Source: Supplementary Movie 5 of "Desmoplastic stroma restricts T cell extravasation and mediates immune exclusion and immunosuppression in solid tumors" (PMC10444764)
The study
The authors treat mice bearing pancreatic tumours with CAR T cells directed against either fibroblast activation protein (FAP), found on a subset of cancer-associated fibroblasts, or the tumour antigen mesothelin, and compare how the T cells behave in the tumour.

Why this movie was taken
It belongs to a set of live two-photon recordings of fresh 500 µm tumour slices, imaged soon after harvest, covering different T cells, days and tumour regions. Here a C57BL/6 mouse with a subcutaneous 4662 tumour had received FAP-CAR T cells 7 days earlier; the supplement lists the region as tumour stroma. No region label is printed, so this rests on the supplement. By the paper's colour scheme: T cells green (EGFP), tumour cells cyan (mCerulean), stromal cells magenta (anti-CD90.2), fibrillar collagen grey-white (second harmonic signal, no label). Single panel, maximum projection of a 70-90 µm stack. Scale bar 100 µm. No clock is printed; the frame interval of this file is not stated.

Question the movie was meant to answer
Where are the T cells relative to tumour cells, stromal cells and collagen, and do they move, and if so how?

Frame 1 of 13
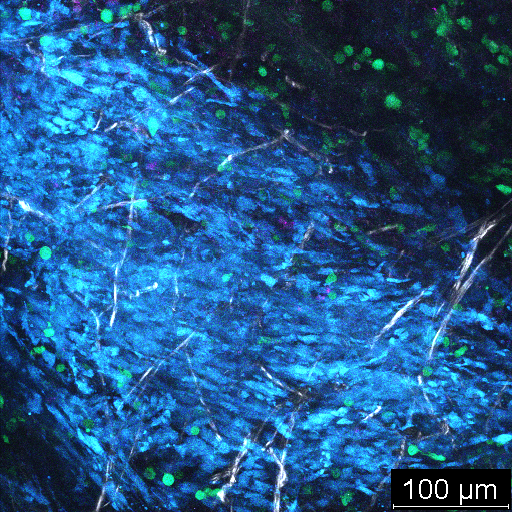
This pancreatic tumour slice pairs mCerulean-expressing cancer cells with the stroma that normally shields them: fibroblasts secrete and remodel collagen, and in other pancreatic tumours this matrix can guide T cells or hold them away from cancer cells. The EGFP-labelled T cells carry a receptor for FAP, so their direct targets are a fibroblast subset rather than the cancer cells. The recording asks whether, seven days after transfer, they are confined to stroma or can travel among tumour cells.

Although the supplement lists this region as stroma, tumour cells dominate it, packed as elongated, roughly aligned cells in a broad sheet. Collagen, seen by second harmonic signal, forms scattered single fibres and a few thicker bundles rather than a continuous capsule. CD90.2-positive stromal cells appear only as sparse, faint patches; FAP-CAR killing could explain this, but so could weak antibody penetration, and one frame without a control cannot decide.

T cells are most numerous in the tumour-cell-poor area beside the sheet, yet many also lie along its edges and within its outline. Because this is a projection, some may sit above or below the tumour cells. Many are round, about 10 µm across, while a few are elongated, a shape compatible with crawling; movement itself cannot be judged yet.

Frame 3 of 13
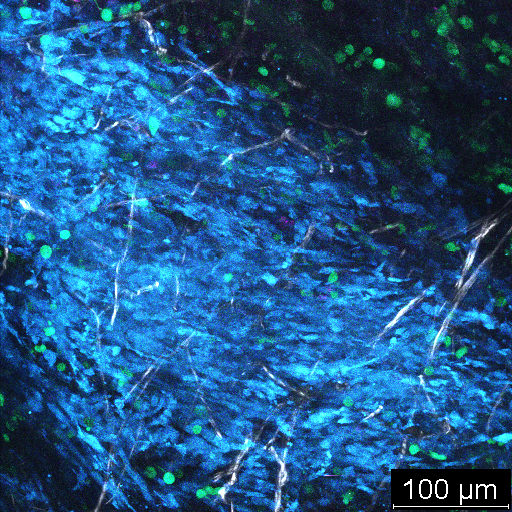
At least one T cell is now clearly displaced among the tumour cells. A bright, round EGFP-positive cell, absent in the first frame, appears inside the sheet and then shifts about 15 µm, more than its own diameter, toward another T cell that stays put. Its neighbours and the nearby collagen hold position, so slice drift cannot explain the shift. It could be crawling up from outside the imaged depth, but it stays round throughout, so a loose cell settling on the cut surface is also possible.

A different T cell, beside the thick collagen bundle at the sheet's edge, brightens, enlarges in outline and becomes elongated while shifting only about 5 µm. It may be rising into the imaged depth or starting to polarise.

Most other T cells barely move, including those crowded in the tumour-cell-poor area. The elongated cell near the sheet's lower edge also stays in place, so its shape was a poor sign of crawling. Arrest could reflect engagement with FAP-positive targets, confinement or loss of fitness; the frames cannot separate these. Some T cells and fibres change visibility together, so a small focus shift could explain both.

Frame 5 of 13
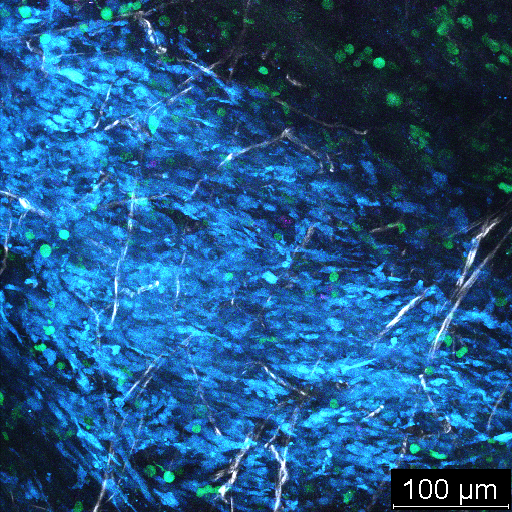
T cell movement here looks intermittent and confined to a few cells. The T cell that had shifted among the tumour cells now holds its place for two frames, stopping roughly 20 µm, centre to centre, from its stationary neighbour; with no visible contact in the projection, nothing suggests it was drawn to that cell. A different T cell, deeper in the tumour sheet, seems to shift about 12 µm sideways in a single frame step and then pause, while nearby T cells and collagen stay put. Stop-and-go motion is typical of T cells searching tissue; pauses could reflect antigen contact or tight packing between tumour cells, which these frames cannot separate.

Two other T cells extend processes without yet moving their bodies. A round T cell near the sheet's lower edge lengthens a thin process, just visible at the previous note, to about 13 µm. The T cell beside the thick collagen bundle narrows again and sends a short extension toward the fine fibres next to it, perhaps a leading edge.

The T cells in the tumour-cell-poor area remain almost stationary, and one T cell beside the short collagen fibre stays bent at its end without travelling along it.

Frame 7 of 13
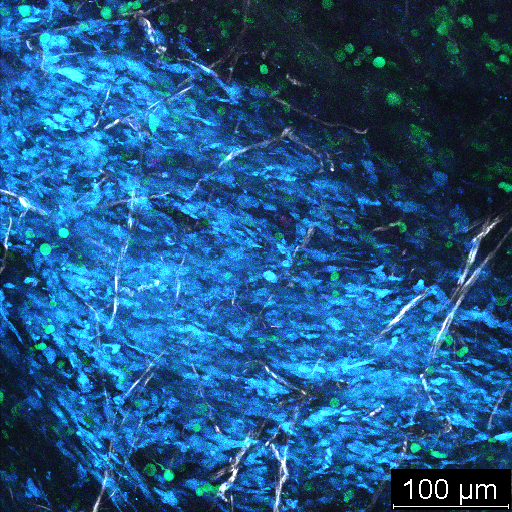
One T cell now squeezes to a new place, the clearest active migration so far. The T cell beside the thick collagen bundle pushes its extension across the fine fibres next to it, and by this frame its EGFP signal is split between the old body and a new front about 17 µm away, joined by a narrow bridge. Stretching through a constriction like this is how T cells pass gaps in a matrix in other tissues (PMC8344977). The path crosses the fibres instead of following them, though a second cell coming into view at the front cannot be wholly excluded.

The other T cells stay almost entirely arrested: both members of the bright pair inside the tumour sheet hold position, and the round cells in the tumour-cell-poor area do not travel.

Near the sheet's lower edge, the round T cell keeps its thin process, now roughly 14 µm long and passing beside its dimmer neighbour across a gap between tumour cells, while its body stays put. Since the process grew out of a stationary body, a probing protrusion is likelier than a trailing tail; contact with the neighbour is unresolved.

Another T cell among the tumour cells dims in place, which a small depth shift explains better than death or departure.

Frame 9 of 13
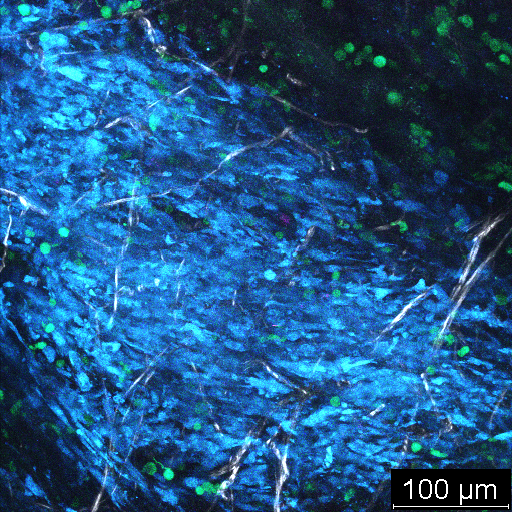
The T cell beside the thick collagen bundle completes its move: the bridge breaks or leaves view, and most of its signal now lies about 19 µm from where it started, over a tumour cell in the projection. A dim remnant stays behind, which could be a detaching tail or a second, deeper cell. A fine EGFP-positive thread also becomes visible between this remnant and another T cell, perhaps a retraction fibre.

In the tumour-cell-poor area, one T cell disappears within a single frame step while adjacent T cells keep their brightness. A general focus shift cannot explain so local a loss. It may have crawled out of the imaged depth or lost its EGFP by rupturing; no fragments or path are visible, so the cause is open.

Most other T cells remain arrested, including the bright pair inside the sheet. Near the lower edge, the stationary T cell still holds its thin process, which keeps a tether or a probing extension both possible.

Most arrested T cells have no visible CD90.2-positive cell beside them; one lies about 14 µm from the clearest CD90.2 patch without moving onto it. The frames therefore give little direct support for stopping on stromal targets, although unstained FAP-positive cells could be present.

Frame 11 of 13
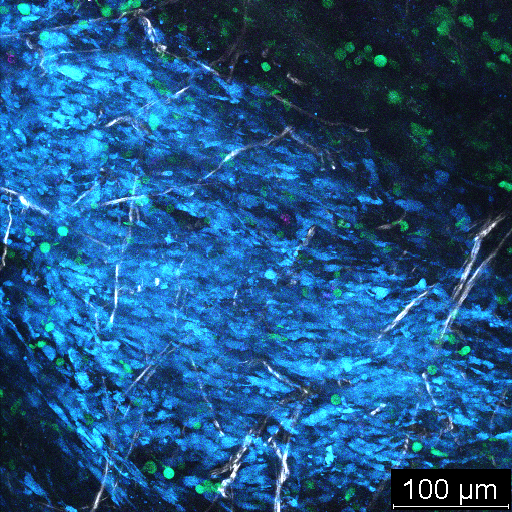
The T cells remain largely arrested, and thin extensions on two of them shrink without any body travelling. The T cell beside the short collagen fibre keeps its curved body, but the arm that lay along the fibre fades. The thin process of the T cell near the sheet's lower edge weakens to a barely visible trace while its body stays put. Both could reflect retraction of probing extensions or attachments, but part of a process can also leave the imaged depth. Loss of the process without forward movement fits a transient extension better than a trailing tail. A shorter process on the stationary member of the bright pair persists, so this change is not shared by all cells.

The T cell that squeezed across the fine fibres beside the thick collagen bundle stays at its new site, and the remnant it left continues to fade, as a withdrawn tail would.

A bright cell where two collagen fibres cross becomes brighter again at the same place. Its signal is largely mCerulean-like, so it is probably a tumour cell returning to focus, not an arriving T cell. Other T cells shift only about 2 µm, some together with their neighbours, which points to slight tissue drift.

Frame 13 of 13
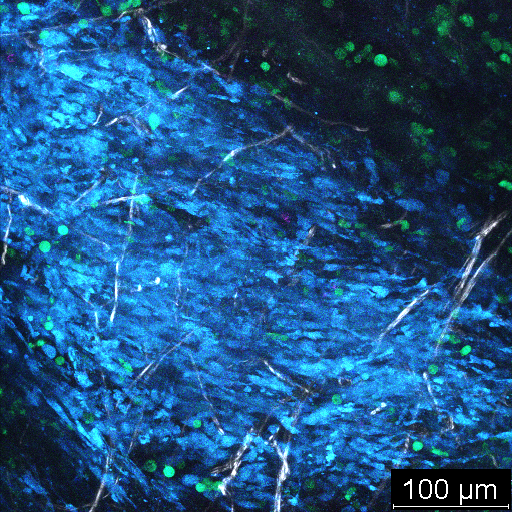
The T cells finish the recording mostly arrested. The bright pair inside the tumour sheet, the round cells in the tumour-cell-poor area and those near the lower edge all keep their places, with shifts of only a few micrometres that resemble slight tissue drift. The T cell that squeezed past the fine fibres also rests at its new site, so its move, too, ended in a stop. Near the lower edge, the last trace of the thin process is gone and its owner is round again.

One T cell within the sheet, dimming in place over many frames, is now lost from view. Some bright tumour cells also dim while one collagen fibre shortens and another lengthens in view, so a gradual depth change explains these better than cell loss or matrix remodelling.

Overall, T cells occur both outside and within the tumour sheet's outline. Three changed place by more than a cell diameter, only one of them with a visible stretch and squeeze, and none visibly followed collagen. Target engagement, dense packing, exhaustion or poor slice health could cause the arrest of the rest; without a frame interval, speeds cannot be calculated.

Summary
FAP-CAR T cells recognise a fibroblast subset, but in this slice they share the tissue with a dense sheet of mCerulean-positive tumour cells, sparse CD90.2-positive stroma and scattered collagen. No clock is printed, so times are frame numbers. At frame 1, T cells are most numerous in the tumour-cell-poor area, and others lie within the sheet's outline. A round T cell enters view in the sheet at frame 2, shifts about 15 µm by frame 3 and then stays beside a stationary neighbour to frame 13. A second shifts about 12 µm between frames 3 and 4. A third, beside the thick collagen bundle, extends a front at frame 5, stretches through a narrow bridge at frames 6-7 and ends about 19 µm away by frame 9. Most others stay round and arrested. One in the tumour-cell-poor area vanishes between frames 7 and 8 while its neighbours are unchanged.

The tissue drifts steadily by only about 4-5 µm in total. Fibres and tumour cells change visibility gradually and unevenly: some areas return toward their frame 1 appearance, others keep changing, so a single depth shift and return does not describe the whole slice. The bright cell at the collagen crossing is present throughout, dimmest near frame 8, and is probably a tumour cell.

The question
The movie answers partly. Frames 1-13 show T cells both in the tumour-cell-poor area and within the tumour sheet's outline, mostly without a visible CD90.2-positive neighbour. A few lie beside collagen, but none visibly travels along it; the squeezing cell crosses fine fibres. Movement is rare and comes as a brief move followed by a long stop in three cells, a weak basis for a general rule. Only the squeezing cell shows the shape change expected of active migration; the first stays round and might be a loose cell settling on the cut surface. The projection cannot prove that T cells lie between tumour cells, and speeds need the frame interval. Neither the cause of arrest nor the effect of the CAR can be judged from this movie alone.

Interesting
A stationary T cell near the sheet's lower edge grows a thin process from frame 3 to about 14 µm by frames 6-9, then loses it by frames 11-13 without advancing. A neighbour in the bright pair holds a shorter one to the end. These could be probing extensions or tethers. I am fairly sure of the shape, unsure of its function. Faster imaging of single optical planes with a membrane or actin reporter would test this.

The T cell that vanishes within one frame step could have crawled out of depth or ruptured. The loss is clear, its cause a guess. The full depth stack and a death dye would separate these.

T cells arrest mostly without visible CD90.2-positive partners. They may contact unstained FAP-positive cells, have already killed their targets, or be exhausted or unhealthy. Confidence in any one is low. FAP staining, a calcium reporter, and slices of the same region with control T cells would help.

